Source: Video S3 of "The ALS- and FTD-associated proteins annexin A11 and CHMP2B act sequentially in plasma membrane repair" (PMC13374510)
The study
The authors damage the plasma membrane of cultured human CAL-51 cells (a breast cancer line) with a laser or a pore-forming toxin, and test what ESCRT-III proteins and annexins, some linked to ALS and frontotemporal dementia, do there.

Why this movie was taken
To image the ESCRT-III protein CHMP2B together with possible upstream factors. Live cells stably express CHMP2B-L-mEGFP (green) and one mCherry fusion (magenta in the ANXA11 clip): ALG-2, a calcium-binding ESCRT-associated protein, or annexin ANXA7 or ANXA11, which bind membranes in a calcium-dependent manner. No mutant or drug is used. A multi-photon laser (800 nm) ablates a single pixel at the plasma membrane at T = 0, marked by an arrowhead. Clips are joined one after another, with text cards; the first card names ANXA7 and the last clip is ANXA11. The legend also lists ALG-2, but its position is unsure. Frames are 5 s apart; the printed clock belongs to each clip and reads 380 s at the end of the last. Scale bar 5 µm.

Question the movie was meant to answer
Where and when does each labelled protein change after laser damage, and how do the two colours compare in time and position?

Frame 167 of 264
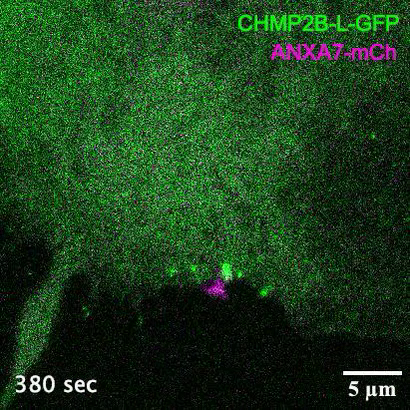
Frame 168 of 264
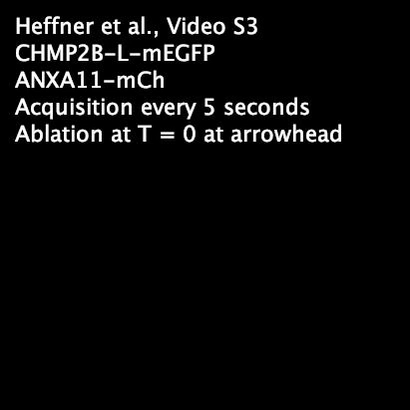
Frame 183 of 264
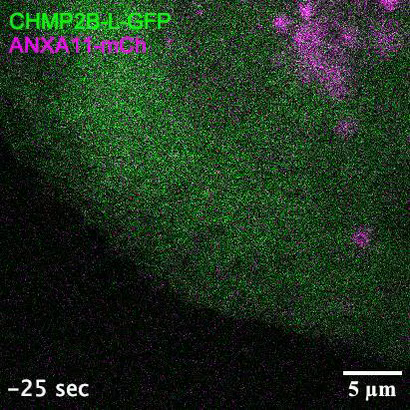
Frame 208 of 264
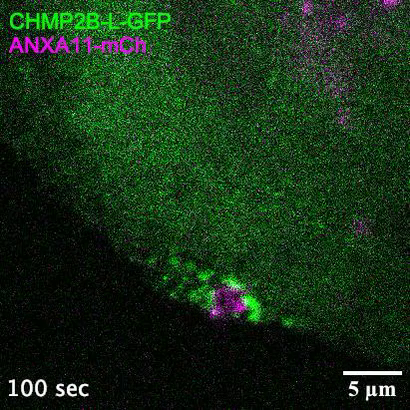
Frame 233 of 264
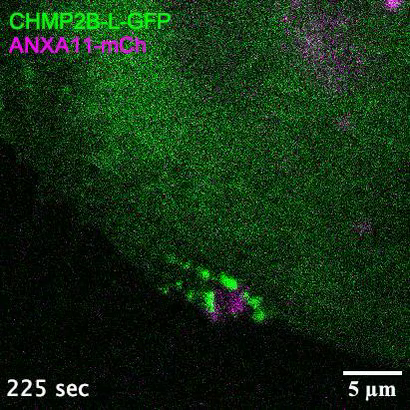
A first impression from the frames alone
A transient, grainy CHMP2B band forms deep in the cytoplasm before any CHMP2B gathers at the wound. Frames: at 45 s (frame 197) CHMP2B is clearly enriched in a broad granular band deep in the cell, while the ANXA11 clump at the margin has almost none. By 75 s (frame 203) the deep band is nearly gone and puncta surround the clump. The notes put its onset at 20–25 s, its peak near 40 s, and weaker signal in between at 50–60 s. Knowledge: ESCRT-III is usually described as gathering at the lesion. Inference: CHMP2B may first bind membrane where a calcium or signalling wave has a particular value, and this permissive zone then retreats to the wound. Too much calcium, or dense annexin, could delay assembly close to the hole. Displaced cytoplasm or a brief change in cell thickness is the main alternative.

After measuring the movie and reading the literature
ESCRT repair protein starts far, then reaches wound
In this cell the repair protein CHMP2B appears in a grainy band about 11 µm from a laser wound before it gathers at the wound; 4 of 10 filmed cells show such a distant start, the authors already describe it as a wave moving to the wound, and its cause is untested.

What this film cannot settle comes first: it has no membrane marker, depth stack, free fluorescent protein or calcium reporter. The order of events can be measured; the cause cannot.

The observation holds. In the ANXA11 cell, CHMP2B about 10.7 µm from the wound rises from 20-25 s, peaks at 1.57 times baseline at 40 s and is nearly gone by 75 s. The innermost micrometre meanwhile falls to about half and exceeds baseline only at 70 s. The band gains real grain, with neighbouring-pixel correlation rising from 0.25 to 0.42 and returning. Drift and saturation are negligible. The mCherry channel rises by up to 16-20% there against 49% for green, so thickness may contribute but is not the main cause.

It does not occur in every cell. Of 10 clips viewed, 4 show a start about 5 µm or more from the wound: this one, ALG-2, and both S4 clips. Six show only edge spots, small patches or, with ANXA11-R235Q, a short-range hollow arc that fills in. Wound size, cell shape or imaging plane may explain the difference; that is inference.

The paper already reports the phenomenon as a 'wave' that travels toward the ablation site and narrows, shown in Fig S3A, with distant starts also visible in S3C and S3D. Fig 3D is this very clip and shows the deep band at 50 s without comment. What remains from this analysis is a measured radius and timing.

On cause, dense ANXA7 or ANXA11 is unlikely to be required: a distant start occurs after their depletion (1 clip), and an arc forms with the non-assembling mutant (1 clip). Calcium is open. The authors state that recruitment is calcium independent, but this is measured at the wound. Their calcium-free example panels show compact spots and no distant zone, which would fit calcium shaping the zone, though few times and cells are shown. The authors call the recruiting pathway unknown.

One measurement counts against a simple travelling wave. The brightest radius stays near 11 µm until 55 s, and the gap fills only weakly before signal appears near the wound. A standing zone replaced by a second, or a wave on curved membrane seen in one optical slice, would both look like this. I favour the second. The nearest other papers opened, on Chmp4b with ANXA7 and on sorcin, mention no distant start in the passages read. Verdict: real, in a minority of clips, and already in the source paper.

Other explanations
1. Thickness, focus or displaced cytoplasm as main cause (about 10%). For: mCherry rises up to 16-20% in the band. Against: green rises 49% and becomes grainy; no drift.
2. CHMP2B on internal membrane such as ER or endosomes, separate from the plasma-membrane wave (about 10%). For: the maximum stays put, no membrane marker. Against: the same order in a thin lamellipodium, and no lysosome relocalisation seen by the authors. ER untested.
The next two are causes of the wave and do not compete with the explanation above.
3. Calcium level sets where assembly starts (about 30%, untested). For: in the calcium-free examples of Fig 4C (20, 45 s) and S4A (60 s) CHMP2B appears as a compact spot with no visible distant zone, which fits calcium shaping the zone. Against: calcium is not needed for arrival at the wound (Fig 4E). Few time points and example cells, and distant zones are absent in most clips anyway, so this decides nothing.
4. Dense ANXA7/ANXA11 blocks assembly near the hole (about 5%). Against: distant start under ANXA7/ANXA11 siRNA in 1 clip, and a hollow arc with non-assembling R235Q in 1 clip. Other annexins untested. For: green beside the clump falls to about 0.5, which local exclusion would explain.

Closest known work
PMC13374510 (source, opened) is nearest: same protein, cells, damage and far-to-near order. Left over here: the starting radius and timing in this clip, the 4-of-10 count, and the non-travelling maximum; these are measurements, not a new phenomenon.
PMC6491720 (passages opened): Chmp4b puncta at laser-damaged membrane within 240 s in MCF7 cells, impaired without ANXA7; no distant start in passages read.
PMC13104859 (sorcin preprint, passages opened): ANXA11 and sorcin first, then ALIX and CHMP4B; depletion blocks CHMP4B at the lesion, unlike the source's CHMP2B. Signal was measured in a box around the repair cap; no wave in passages read.
PMC9436306 (abstract only): calcium and ALG-2 recruit ALIX and ESCRT-III in vitro.
PMC8033747 (abstract only): CHMP2B binding is enhanced by PI(4,5)P2; no wounds.

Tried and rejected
- Drift, saturation and repeated frames as causes: rejected.
- Thickness or focus as main cause, using mCherry in the same mask: up to 16-20% against 49%.
- My first draft treated the authors' calcium independence as evidence against a calcium-shaped zone. Withdrawn: it concerns arrival at the wound, and the calcium-free panels show no distant zone.
- A general claim that every wound shows the distant start: rejected, 6 of 10 clips do not.
- Radial intensity in S4: near-wound values confounded by edge movement and possibly PI bleed; I rely on frames and on granularity radius (control clip 9.8 µm at 30 s, 5.2 at 35-40 s, 2.2 at 45-50 s, 0.8 at 55 s). In the siRNA clip granularity peaks at 6.8 µm from 5 to 25 s, so its onset is weakly defined.
- Radial measurement in the ANXA7 clip: no deep band; edge retraction makes inner bins unreliable.
- Searches found no other paper with a distant-start ESCRT wave.
- First script failed on a missing module.

